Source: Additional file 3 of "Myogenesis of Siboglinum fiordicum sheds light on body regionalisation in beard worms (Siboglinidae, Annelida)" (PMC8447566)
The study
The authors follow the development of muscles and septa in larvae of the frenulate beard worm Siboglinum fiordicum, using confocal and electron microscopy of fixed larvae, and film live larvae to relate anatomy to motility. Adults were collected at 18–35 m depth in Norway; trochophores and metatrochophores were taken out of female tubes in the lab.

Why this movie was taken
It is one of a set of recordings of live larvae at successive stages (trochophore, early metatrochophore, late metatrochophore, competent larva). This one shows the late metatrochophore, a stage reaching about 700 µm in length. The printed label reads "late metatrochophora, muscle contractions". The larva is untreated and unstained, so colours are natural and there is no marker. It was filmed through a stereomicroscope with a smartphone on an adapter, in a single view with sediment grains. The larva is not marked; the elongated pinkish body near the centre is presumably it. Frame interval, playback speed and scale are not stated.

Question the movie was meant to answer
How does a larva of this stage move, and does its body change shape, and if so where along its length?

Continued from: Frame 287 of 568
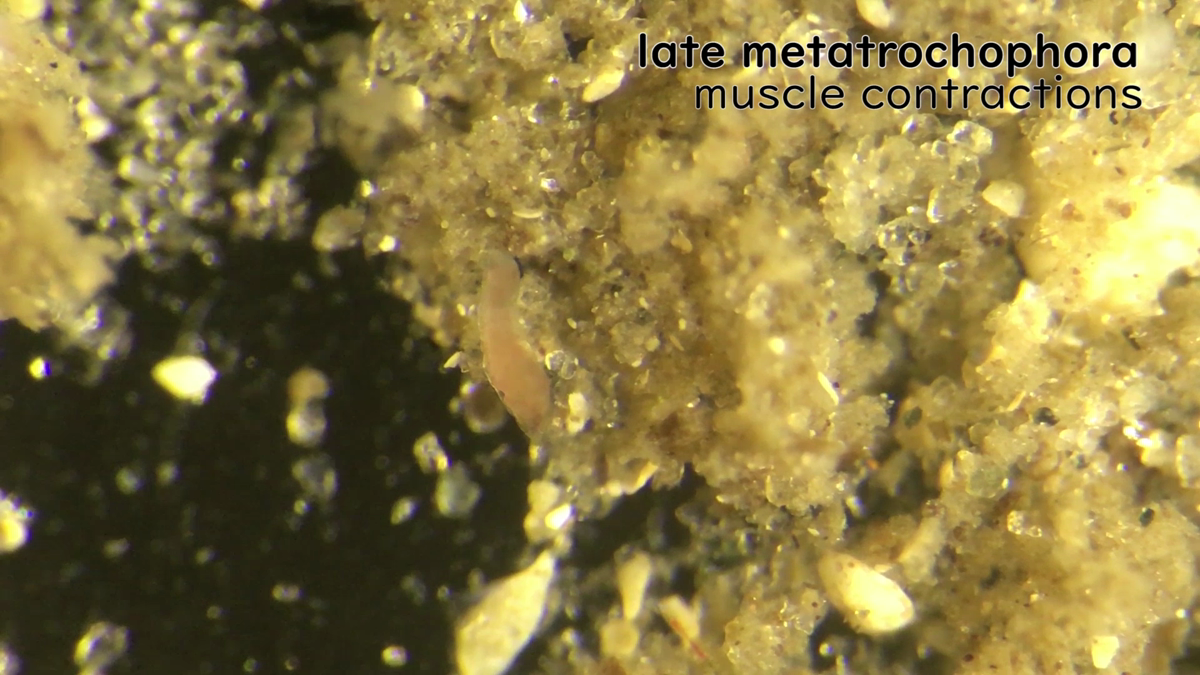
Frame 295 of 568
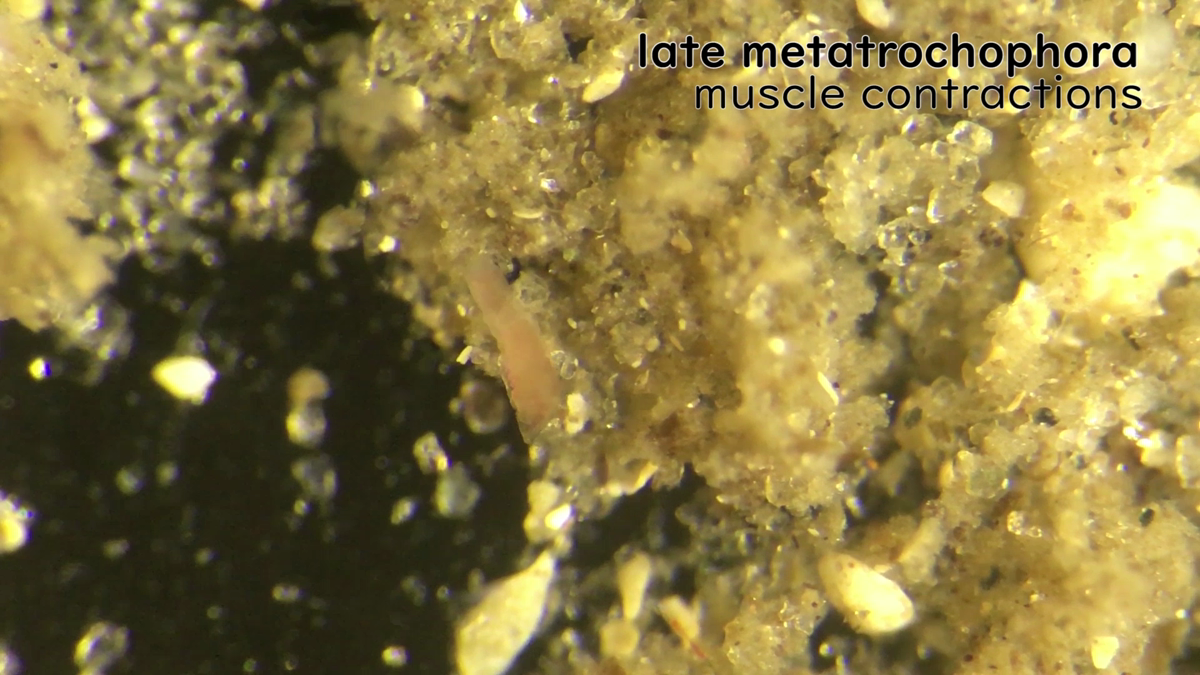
The larva releases its sediment-facing curve and straightens, slowly at first and then quickly in the last few frames. Longitudinal muscle on the concave flank has probably relaxed while the water-facing fibres pulled. Because the body stops near straight, recoil could have done much of this, and only a continued swing toward the water would show active reversal.

The slender end sweeps toward the water, reopening the gap between grains, while the mid-body moves back against the sediment and the small water-side grain follows the retreating flank. The slender region is now nearly straight and thinner, with a clear step in width where it meets the still-broad stout region. This again suggests that the two regions are under different muscle tension.

The water-facing flank of the stout region now looks finely scalloped, with several dark marks along it. Wrinkling of a flank that has just shortened would fit, partly reviving that idea, but a slight roll could expose the same texture. Net travel remains slight.

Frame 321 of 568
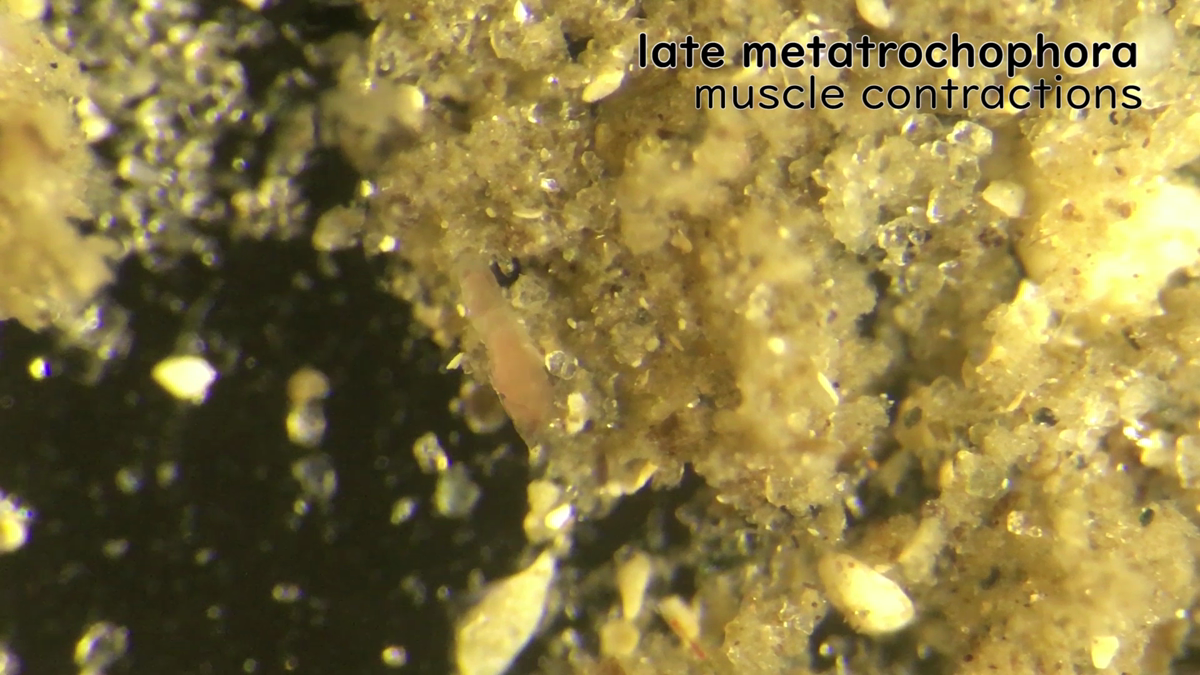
The larva carries its swing past straight into a bend toward the water, the continuation that marks the last straightening as active reversal rather than recoil alone. Longitudinal muscle on the water-facing flank probably shortens first: both ends move toward the water and draw slightly inward, while the mid-body bows against the sediment. The larva then eases this curve gradually and straightens faster at the end.

As it straightens, the mid-body sweeps toward the water, uncovering the sediment-side grain and tipping the small grain outward. The stout region slims and its end tapers and reaches further out, as circular muscle squeezing would produce, although a roll or elastic recovery could contribute. Its water-facing flank also looks smoother, which supports contraction wrinkles.

The transverse line persists, with a paler zone between it and the stout region. This fits lasting regional anatomy, perhaps with less yolk there, but does not locate the septum. Net travel remains slight.

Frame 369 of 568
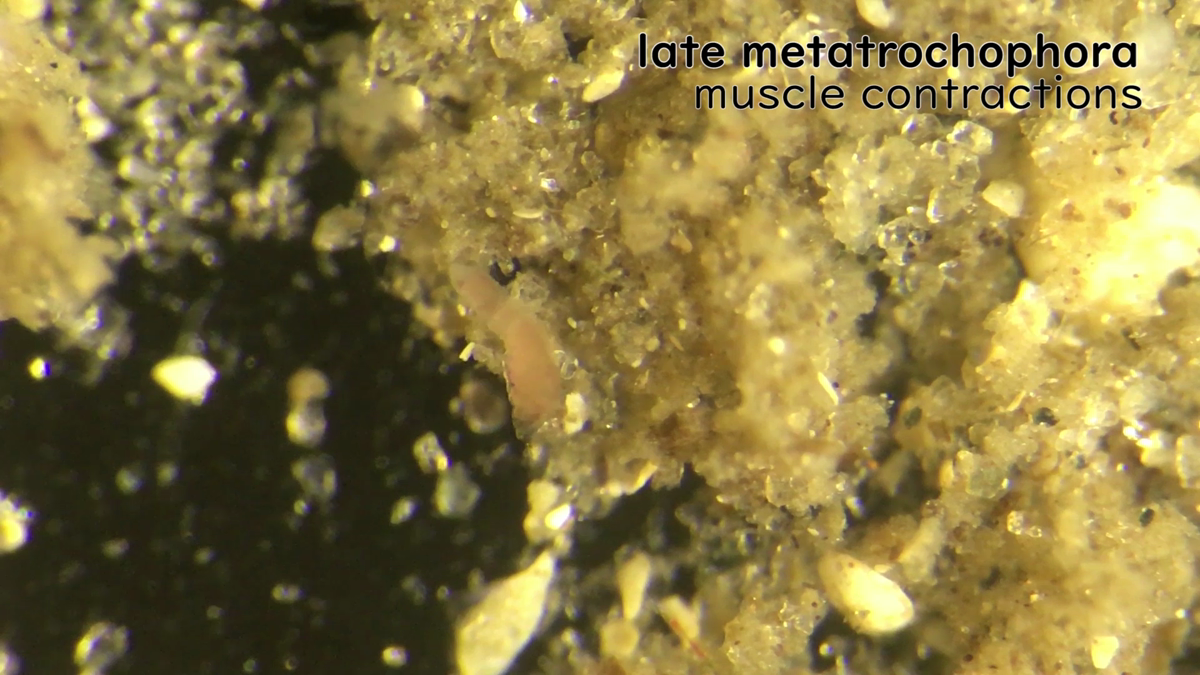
The larva pauses, makes a separate shortening twitch, re-extends, and only then bends toward the water. After a slight, brief bow toward the sediment, it stays nearly straight for much of the interval. The stout region then draws in its translucent tip and becomes rounder and thicker without bending. Longitudinal muscle probably contracts on both flanks while circular muscle yields. It soon draws the tip out again, and the main curve appears within the last few frames as the water-facing side pulls harder. Shortening and bending are therefore separate acts here, as they would be if the flanks can be driven together or one at a time.

In the bend both ends move toward the water and the mid-body presses back against the sediment, partly covering the grain there, while the small water-side grain follows the retreating flank. The slender region becomes shorter and thicker, and the sharpest angle lies in the paler zone next to the stout region. That zone may be the flexible joint I proposed, perhaps because it is thinner or holds less yolk.

The dark marks on the water-facing flank vanish during the twitch, reappear as the body lengthens, and lie slightly inside the outline once it bends. The flank probably folds or rolls out of view as it shortens and rolls toward the viewer in the bend. It is scalloped again now that it is concave, which supports contraction wrinkles. The stout tip's withdrawal is a shape change, without clear travel.

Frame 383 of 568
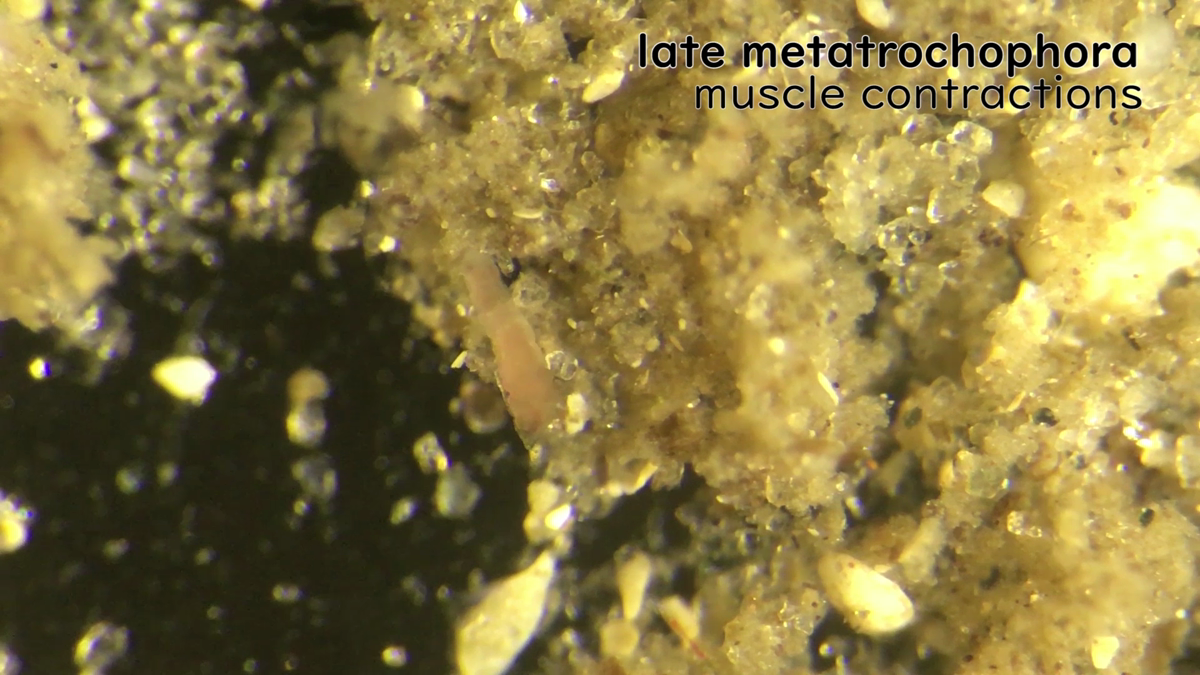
The larva deepens its water-facing bend only briefly, then releases it almost at once, unlike earlier bends that it held. Longitudinal muscle on the concave flank probably peaks and relaxes while the opposite flank takes over. The body straightens progressively rather than in one late snap, so elastic recoil could contribute substantially, and it has not yet passed into the opposite curve.

The slender end swings toward the sediment, partly covering the gap between grains, while the mid-body moves toward the water, uncovering the sediment-side grain and tipping the small grain outward. The angle in the paler zone opens as the body straightens, again consistent with a flexible joint there.

The stout region also slims, and its end tapers and reaches further out. This repeats the coupling of straightening with elongation, as circular squeezing would produce, although relaxing longitudinal muscle or a roll could contribute. Its water-facing flank becomes smoother as it lengthens, further supporting contraction wrinkles. Net travel remains slight.

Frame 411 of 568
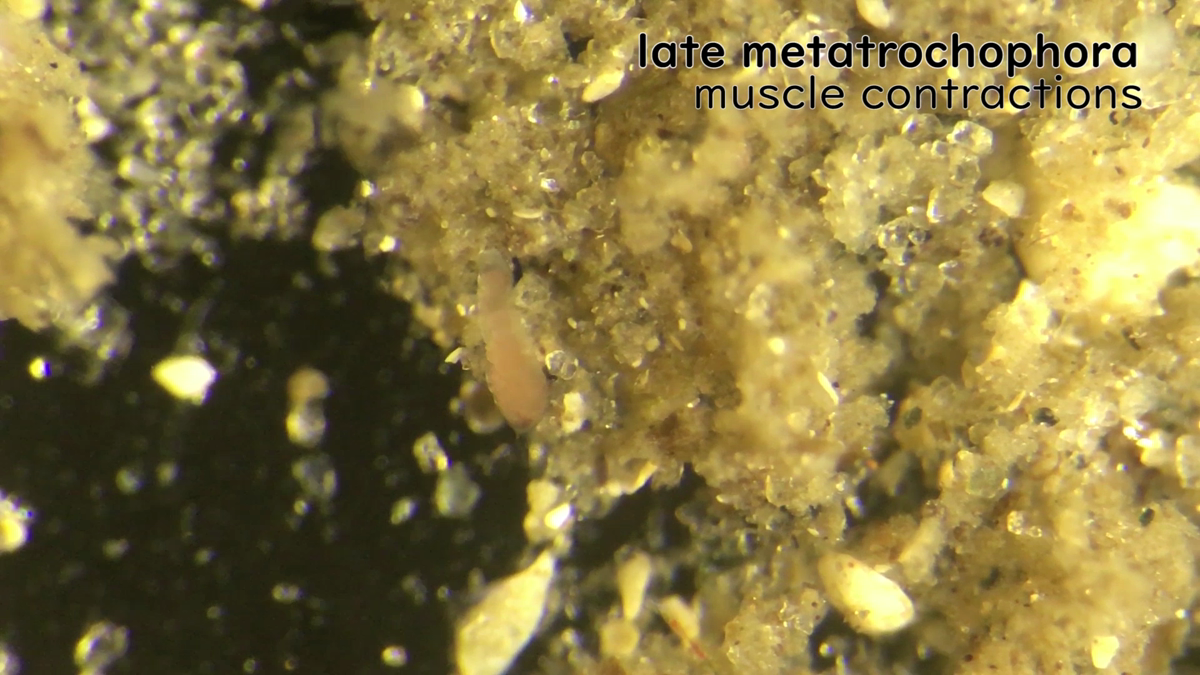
The larva completes its swing by carrying the slender end toward the sediment, then stays nearly straight before shortening as a whole. The early swing probably ends as tension evens out across the two flanks. The later shortening is better explained by longitudinal muscle contracting on both sides while circular muscle yields: the stout region thickens gradually, then quickly draws in its tapered tip and becomes rounded, and the slender tip also retreats slightly. Internal pressure would turn that shortening into width, much of it in the stout region, although tilt could add to the effect.

The water-facing flank of the stout region becomes finely scalloped again, this time without being concave. That favours wrinkles from axial shortening rather than from bending alone. The small grain beside it tips outward as the thickening flank advances. The slender region stays narrow with a pale tip, so the two regions respond unequally. The larva previously shortened before bending, but here no strong bend has followed yet, and both ends drawing inward gives no clear travel.

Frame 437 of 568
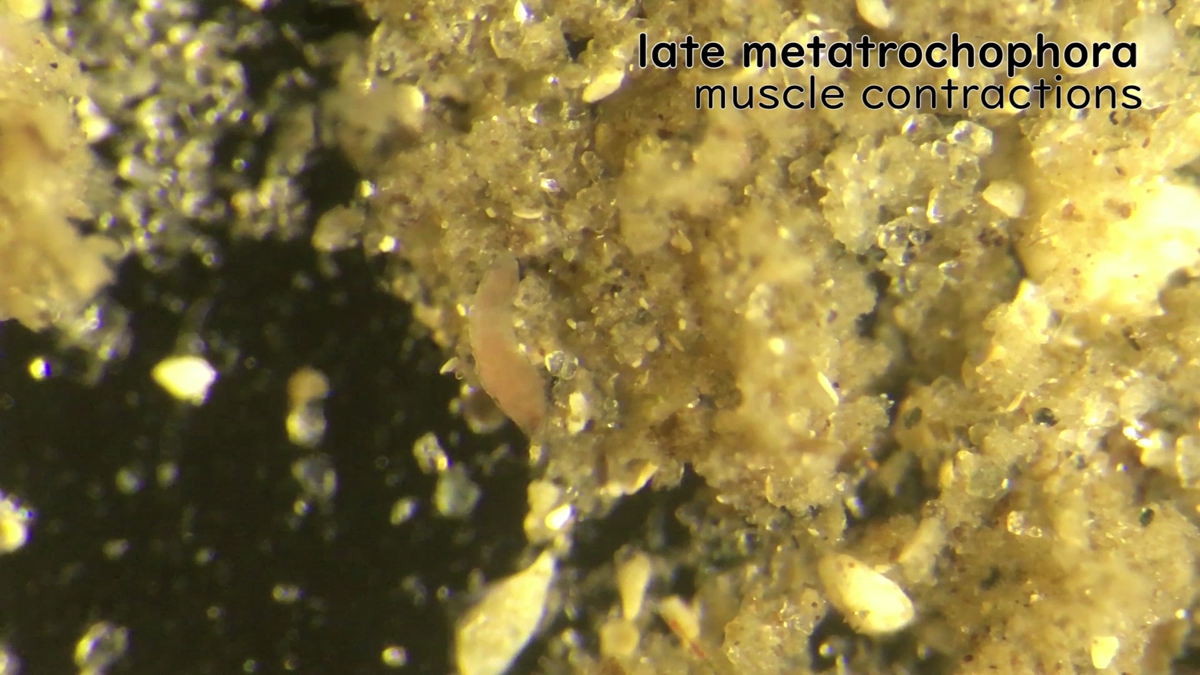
The larva holds its shortened posture briefly, then re-extends quickly and curves toward the sediment. The stout region lengthens first, its rounded end slimming to a taper that reaches further out, as expected if circular muscle squeezes while longitudinal strands relax, though recoil could contribute. Longitudinal muscle on the sediment-facing flank then probably outpulls its counterpart: the curve deepens progressively, the mid-body bows toward the water and tips the small grain outward, and the slender end hooks over the gap between grains.

As in the earlier twitch, the larva recovers its length before it bends, but this time the curve goes the opposite way. Shortening therefore does not fix the side of the next bend.

The slender region thickens as the stout region slims, so the step in width between them softens. Local longitudinal contraction in the slender region could do this, as could fluid displaced from the stout one, if the early septum allows it, or a roll. The curve spreads smoothly across both regions rather than kinking at the proposed joint. Net travel remains slight.

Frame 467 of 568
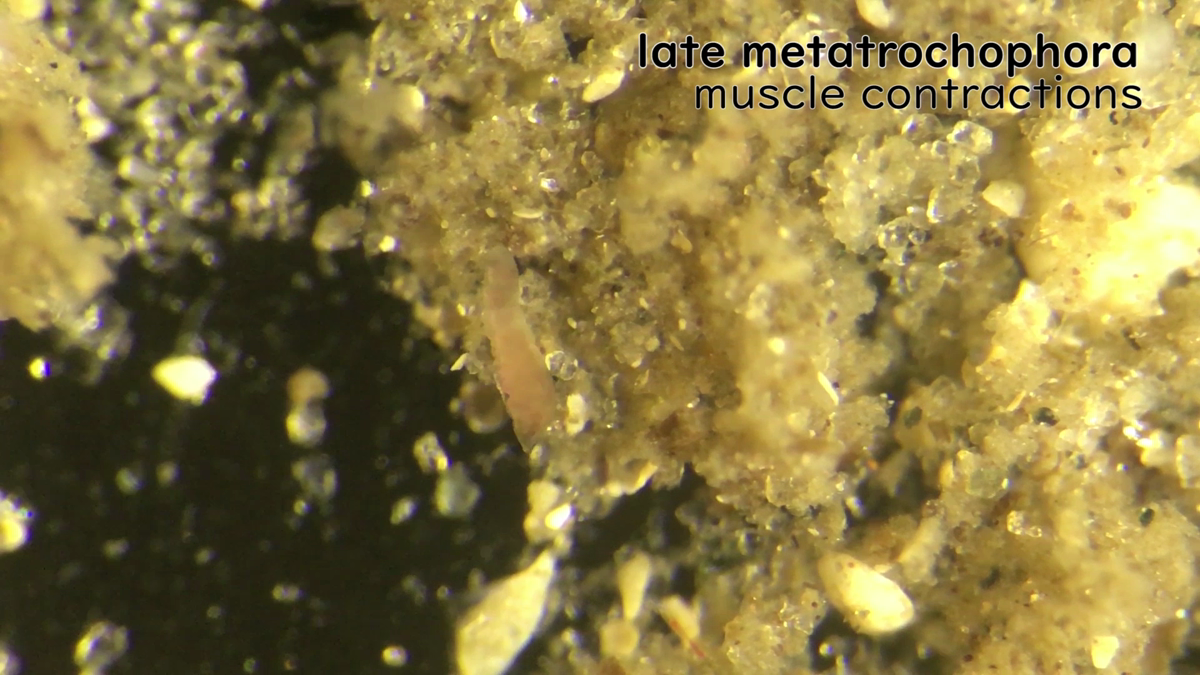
The larva deepens its sediment-facing curve slightly, then releases it progressively and ends nearly straight and longer. Longitudinal muscle on the concave flank has probably peaked and then relaxed, with fibres on the water-facing side helping. Since the body has not passed into the opposite curve, recoil could account for much of the unbending.

The mid-body moves back toward the sediment, the small water-side grain settles after the retreating flank, and both tips reach slightly further out. The slender region thins markedly while the stout one remains broad, restoring the step in width and the transverse line between paler zones. Local circular squeezing, or relaxation of longitudinal fibres that had thickened this region, would fit; so would fluid moving back into the stout region.

The water-facing flank of the stout region shows scallops and dark marks again, although the body has lengthened. This weakens my reading of them as wrinkles from overall shortening; unbending of that flank or a slight roll now seems as likely. Net travel remains slight.

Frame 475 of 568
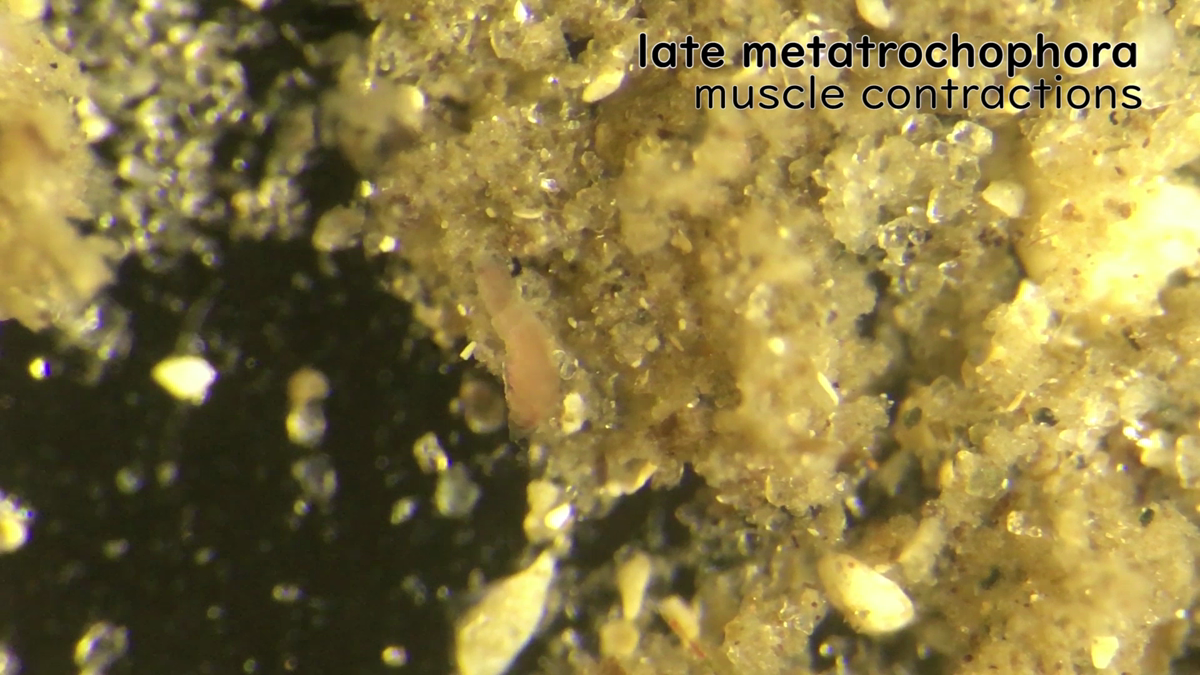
The larva carries its straightening on into a bend toward the water while shortening. This continued swing indicates active reversal, so recoil probably contributed less to the preceding unbending than I suggested. The slender end moves first, reopening the gap between grains. The stout region then draws in its tapered tip, faster toward the end, and becomes rounder and thicker. Longitudinal muscle is probably shortening both flanks, with a stronger pull on the water-facing side, while circular muscle in the stout region yields to the internal pressure.

The slender region retreats too but stays narrow, so the step in width sharpens. Circular tone there may resist widening, or the early septum may limit fluid exchange; a roll could also contribute. The angle forms at the border between regions, again supporting a flexible joint. The mid-body presses toward the sediment and the small water-side grain follows its flank. Both ends draw inward, so the shape changes without clear travel.

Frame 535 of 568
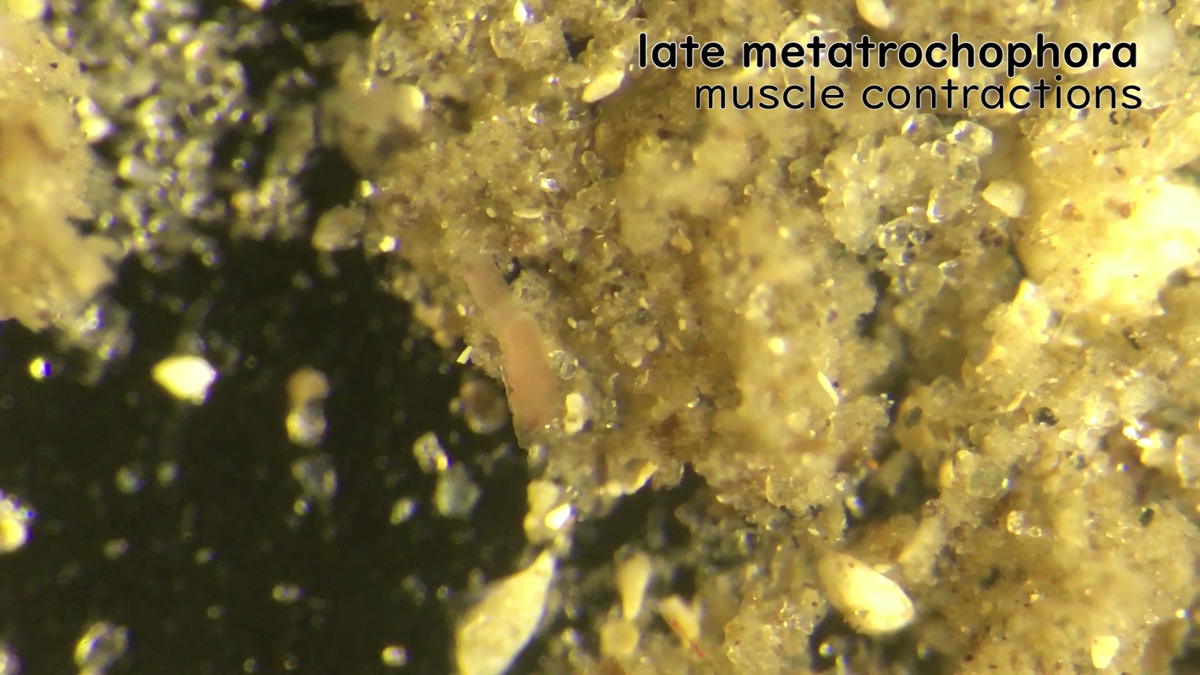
The larva deepens its bend toward the water within the first few frames, holds it for about half of the interval, then unbends progressively. Longitudinal muscle on the water-facing flank has probably pulled hard, kept up that pull, and then relaxed. The slender end swings toward the water, opening the gap between grains, and the angle again lies near the border with the stout region, which supports a flexible joint there.

The stout region starts to lengthen while the bend is still held: its withdrawn translucent tip reaches out again before the body unbends, and then extends further as it straightens. As in the earlier held bend, this lengthening is not simply a result of unbending; circular squeezing or local relaxation of longitudinal fibres would fit. The slender region lengthens during the unbending but stays narrower. A pale transverse band now stands out at the step in width between them, as expected of a lasting regional boundary, although the septum is not resolved. The slender end finally eases slightly back toward the water, too little to call a new bend.

The dark marks and uneven edge on the water-facing flank persist during elongation, further weakening my reading of the scallops as contraction wrinkles. Both tips reach outward, so this is re-extension without clear travel.

